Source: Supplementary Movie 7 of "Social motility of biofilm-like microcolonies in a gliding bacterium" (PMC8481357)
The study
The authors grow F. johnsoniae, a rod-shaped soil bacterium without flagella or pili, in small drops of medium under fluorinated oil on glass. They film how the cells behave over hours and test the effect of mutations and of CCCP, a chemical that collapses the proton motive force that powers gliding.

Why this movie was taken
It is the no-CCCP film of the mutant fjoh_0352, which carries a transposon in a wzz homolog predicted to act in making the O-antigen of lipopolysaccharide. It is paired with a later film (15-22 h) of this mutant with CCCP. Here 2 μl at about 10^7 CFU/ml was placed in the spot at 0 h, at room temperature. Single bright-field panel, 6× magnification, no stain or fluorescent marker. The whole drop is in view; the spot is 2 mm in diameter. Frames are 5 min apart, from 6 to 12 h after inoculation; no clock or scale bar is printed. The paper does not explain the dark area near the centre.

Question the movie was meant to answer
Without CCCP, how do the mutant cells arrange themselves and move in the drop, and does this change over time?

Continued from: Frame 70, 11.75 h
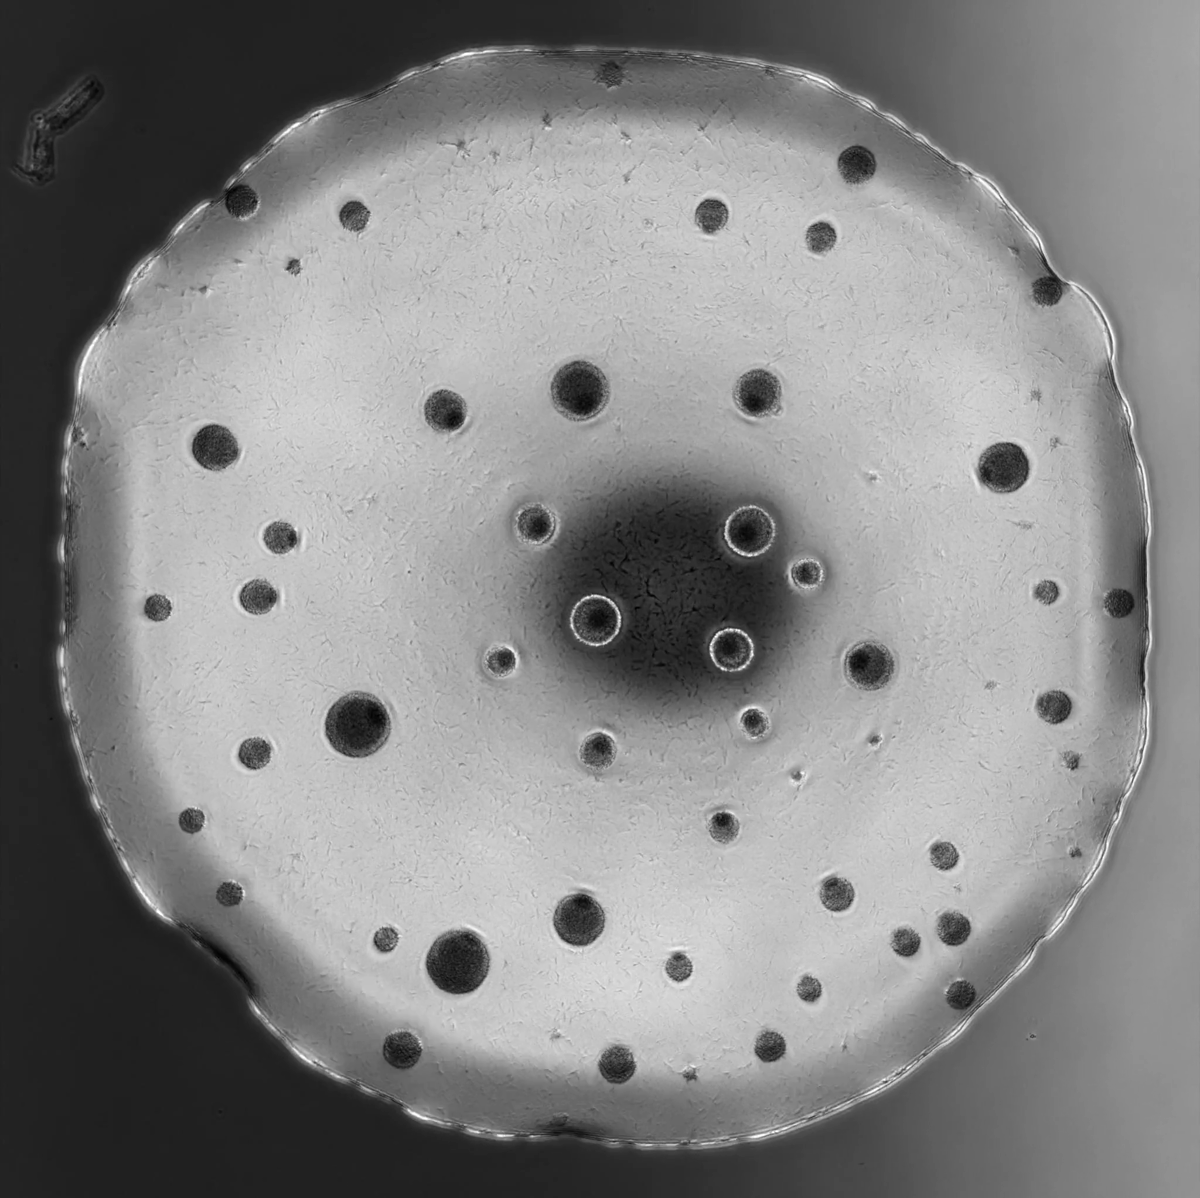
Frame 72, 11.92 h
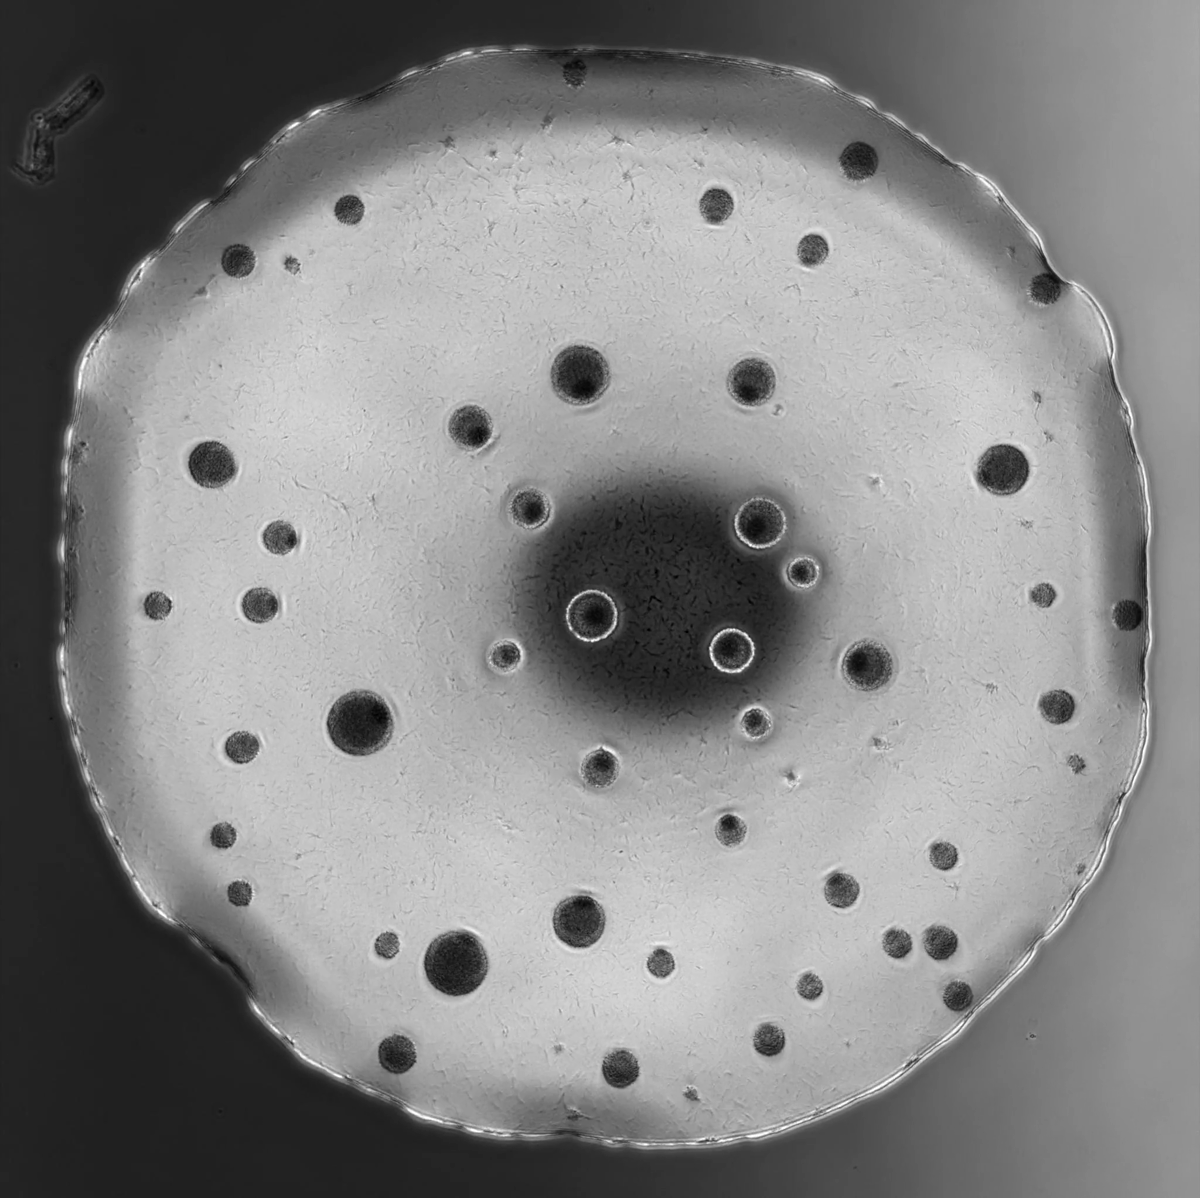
The microcolonies stay in the travelling phase: all of the roughly 45 compact bodies persist, with no fusion, and the two largest keep their place. Large, sudden changes in this population of balls now come only when partners happen to meet; the slow widening is too small to see in ten minutes.

Movement remains local. The microcolony at the upper left rim covers about 90 µm inward in the last five minutes, ending beside a small star that barely shifts. Above the dark centre, one microcolony moves inward about 55 µm while its larger neighbour goes outward about 30 µm. Pairs at the lower left and lower right close to about 110 and 75 µm without touching, so fusion could follow, but earlier close pairs have also separated.

Cohesion shifts mostly in the smallest groups. Below and to the right of the centre, a tiny clump becomes looser. The ragged microcolony at the upper rim reverses, going back about 65 µm along the edge, and looks more compact, so its traction can change sign within minutes. Free rods persist, so aggregation remains incomplete near 12 h.

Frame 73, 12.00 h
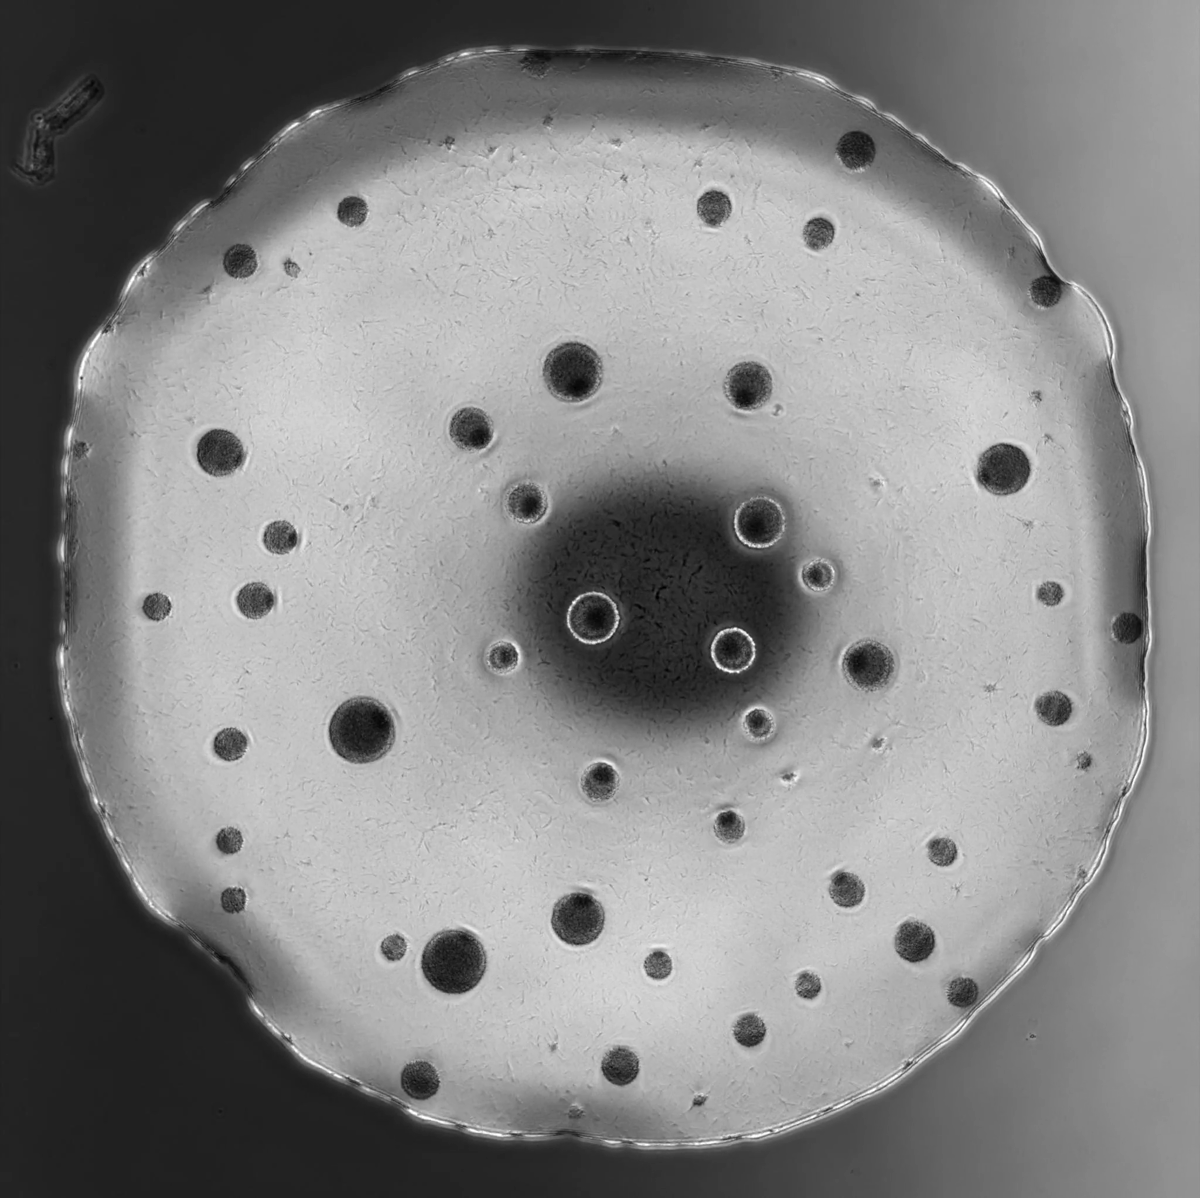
The microcolonies resume coarsening at the end: the close pair at the lower right becomes one round body within five minutes, leaving about 44. It is roughly 73 µm across, near what two balls of about 53 and 62 µm would give, so merging again accounts for the size and the cells probably slid into one packing.

The others keep moving separately. One near the lower left rim goes about 60 µm outward, while another near the lower rim shifts about 40 µm sideways and the two largest barely move. A small microcolony closes on one of those giants, from about 130 to 110 µm between centres. Below the dark centre, one loses a projecting tuft and becomes smooth, so its surface cells were probably drawn in or released.

Over six hours this mutant went from dispersed cells to mobile balls that fuse and, between fusions, widen by about 6 µm per hour, so the wzz disruption doesn't prevent aggregation. Free rods remain, but sparser than at 10 h, so capture probably feeds that growth. Whether gliding drives it needs the CCCP film.

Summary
*F. johnsoniae* rods can grip glass or neighbours with surface adhesins. From other work, a proton-driven motor moves these adhesins, so adhesion and traction are coupled (PMC8986121). At 6.00 h the mutant cells were mostly dispersed. From about 6.5 h they gathered into star-shaped clusters, first near the middle where cells were densest, then toward the rim by about 9 h. From 7.5 h many stars compacted into rounded microcolonies.

These travelled in differing directions and fused when contact held. Two-lobed bodies became round within about five to ten minutes, too fast for division, so attached cells probably slid past one another. Fusion was frequent from about 8 h, with bursts at 9.00-9.67, 10.0-10.5 and 10.9-11.25 h, then paused until one last merger at 12.00 h. About 44 compact bodies remained, the largest roughly 120 µm across. Growth did not come from fusion alone: in the last hour unmerged bodies mostly widened by about 6 µm whatever their size, and the total microcolony volume, treated as spheres, about doubled from 10 to 12 h. Free rods outside the dark centre became about a third to two-fifths sparser between 10 and 11 h, so capture probably supplied part of it. Coarsening probably slowed as close partners ran out.

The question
Without CCCP, the mutant cells arrange themselves into mobile, rounded microcolonies, and this clearly changes over time. The frame at 6.00 h shows dispersed rods, 9.00 h many small clusters, 9.75 h about the greatest number of microcolonies, 11.17 h a merger caught midway, and 12.00 h fewer, large, separated balls.

The movie answers the arrangement question clearly and the movement question partly. Microcolonies travel, pause and reverse independently, and even close neighbours show no tendency to move the same way, which fits local traction better than one current. Five-minute gaps leave some identities uncertain and individual gliding unresolved. This movie alone cannot show that gliding powers the motion. In the paper's CCCP film, apparently of the same drop from 3 h after the drug, typical five-minute steps are about 6 µm at first and then below 3 µm, against about 9-12 µm here, which supports a proton-motive source, though those microcolonies are older. The wild-type film shows slower, more irregular and more numerous clusters, so the mutation may promote compaction and fusion; these are single drops.

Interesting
First, microcolonies coalesce like viscous drops. Across about 20 mergers, product diameters lay close to the summed volumes of spheres and below what flat discs would give, suggesting three-dimensional balls whose cells rearrange. Other work describes such motile balls, zorbs, with a polysaccharide core and base cells attached by one pole (PMC10936215). I am fairly confident of the rounding, less of its cause. Confocal imaging of mixed, differently labelled cells, with CCCP added at contact, would test whether rearrangement is active.

Second, contact does not ensure fusion. One pair stalled before joining by 10.50 h, while others nearly touched and parted. Adhesion may have to outlast traction; I am moderately sure of the behaviour, but the mechanism is a guess. Faster filming of adhesin and motor mutants could separate the two.

Third, small microcolonies sometimes loosen into stars and retighten: one near the right rim opened at 11.33 h, tightened by 11.42 h and opened again at 11.67 h, while free rods persist to 12 h. Cells may exchange between the two states, or some may never join. The loosening is clear; confidence in exchange is low to moderate. Photoconverting cells in one cluster and tracking them would tell.

